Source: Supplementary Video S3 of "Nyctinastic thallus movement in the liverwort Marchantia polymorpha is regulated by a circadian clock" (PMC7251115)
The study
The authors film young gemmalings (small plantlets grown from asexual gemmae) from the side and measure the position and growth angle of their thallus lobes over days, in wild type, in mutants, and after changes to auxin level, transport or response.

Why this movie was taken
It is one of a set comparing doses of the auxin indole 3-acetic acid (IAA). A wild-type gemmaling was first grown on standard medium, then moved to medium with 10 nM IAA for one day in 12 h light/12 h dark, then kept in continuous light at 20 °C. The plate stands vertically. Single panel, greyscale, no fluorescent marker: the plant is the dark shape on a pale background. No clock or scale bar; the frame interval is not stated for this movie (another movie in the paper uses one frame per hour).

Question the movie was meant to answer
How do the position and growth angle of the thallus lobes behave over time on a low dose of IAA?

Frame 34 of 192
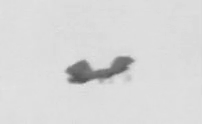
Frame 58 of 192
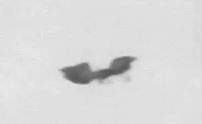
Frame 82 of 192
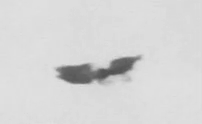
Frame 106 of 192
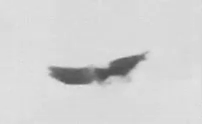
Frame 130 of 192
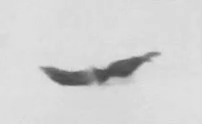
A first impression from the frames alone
Lobes on low IAA keep a shared rise-and-fall of about 25 frames for about six cycles in continuous light. Seen in frames: both lobes are low near frames 27, 50, 77, 100, 127 and 150 and high near 38, 66, 89, 116, 140 and 164, while the plant grows to almost three times its early span. The swing does not die out as the lobes enlarge, although it weakens in the broad lobe. Established knowledge: circadian control of thallus lobe position is reported in this species, so the rhythm alone is not new. My earlier comparison with the companion movies found matching timing in the mock plant and no clear rhythm at 100 nM. Inference: low IAA may lower mean lobe angle without stopping the oscillator, while higher IAA masks or flattens its output. The frame interval is unstated, so a daily period is unproven.

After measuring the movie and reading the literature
Liverwort lobes keep daily rhythm on weak auxin
In one filmed liverwort plantlet on a weak dose of the hormone auxin, both lobes keep rising and falling about once a day for a week in constant light, which the source paper already states and plots.

Two tests that the mechanism needs cannot be run here: no clock mutant or clock reporter was filmed on auxin, and no cabinet temperature log is given. What follows concerns one plant.

Young Marchantia plantlets wave their lobes up and down daily. In this plantlet on 10 nM auxin, 2 of 2 lobes keep doing so in continuous light. Tips dip together near frames 26, 51, 76, 100, 126 and 152 and peak near 38, 65, 88, 115, 138 and 165, a period of 25.25 frames. The first reader's frame numbers are right within about four.

The swing is small, so I tested artefacts. Frames are not repeated. The base moves about 0.2 px and correlates modestly with the tips, but subtracting it leaves the rhythm: all four lobe measures pass a filtered random-walk null over the whole movie (p=0.001-0.003). A free period search is less decisive: tip fits beat chance only moderately. In the late half the tips alone do not pass (p=0.114, 0.073), while the outer thirds of both lobes do (p=0.006, 0.003). Lobe angles correlate at 0.83. The rhythm weakens with growth, chiefly in the left lobe.

The companions agree in part. In mock, the left lobe has the same period and phase; the right lobe has no clear rhythm over the whole movie. At 100 nM neither lobe passes; early extrema in the left lobe fall at the expected times, but the test does not support them. Video S1 waves in both lobes by eye, though its right third just misses significance.

The explanation is the circadian clock, and the source paper says so. It reports waving throughout on mock and 10 nM auxin and earlier damping at 100 nM, citing these movies, and names contact with the medium as a possible cause. Fig. 4c plots the doses over 0-192 h; the 10 nM peaks fall at the frame numbers here, from which I infer hourly frames. Clock mutants lose the movement without added auxin. The lower mean angle on auxin is in the published average; this plant's own mean angle dips and returns to its start. The paper also reports a longer period with dose, which one plant per dose cannot test.

The lobe resting on the medium loses more tip amplitude than the free lobe. That hints at mechanical masking, but the free lobe's angle swing also falls and the free mock lobe loses its rhythm. I leave it open. The observation is real and already published; only per-lobe tracking of one plant is added.

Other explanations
1) Camera or plate drift: rhythm and synchrony survive base subtraction; below 0.03. 2) Filter artefact: excluded over the whole movie (p=0.001-0.003) and by synchrony, though late tips alone do not pass; below 0.02. 3) Cabinet temperature or watering cycle: Methods state constant 20 C, no log shown; a 25 h period and the arrhythmic clock mutants argue against it; not testable here; about 0.03. 4) New tissue and the hooked right tip move the tip centroid late: plausible for part of the tip signal after about frame 140; outer thirds still pass late. 5) Cause of left-lobe damping: contact with the medium (44% of its width at base level early, 63% late; right lobe 0-10%) agrees, but the mock right lobe, 0% contact, also loses a clear rhythm. Size, viewing angle and contact cannot be separated.

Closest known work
PMC7251115 (source, opened): same observation, dose comparison and interpretation. Left as new: only the per-lobe tracking of one plant. PMC9202859 (opened, passages around the search words): Marchantia evening-complex mutants and auxin; no lobe waving on IAA in those passages. PMC6042438 (abstract only): auxin and circadian flower opening in waterlily. PMC4445800 and PMC5209843 (abstracts only): methods for circadian leaf movement in Arabidopsis.

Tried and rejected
Outer-6-column tip tracking was replaced by weighted tips, lobe thirds and angles. A check crashed and gave no full result. The published lengthening of period with dose is not visible here (mock left lobe and 10 nM both 25.25 frames), but one plant each cannot test it. 'No clear rhythm at 100 nM': extrema at 15, 26, 38, 50, 67 in the left lobe match the rhythm by timing, but the early-window test does not pass (left tip p=0.121, left third 0.408; right tip 0.050, at the edge of the window), so this is suggestive only. The 100 nM right tip reached R2 0.63 at 37.5 frames, showing that an unrestricted fit can mislead. 100 nM lobe thirds also correlate, r=0.67, so synchrony alone does not prove a rhythm. Video S1 right tip was mistracked; the picture has a coloured edge strip.

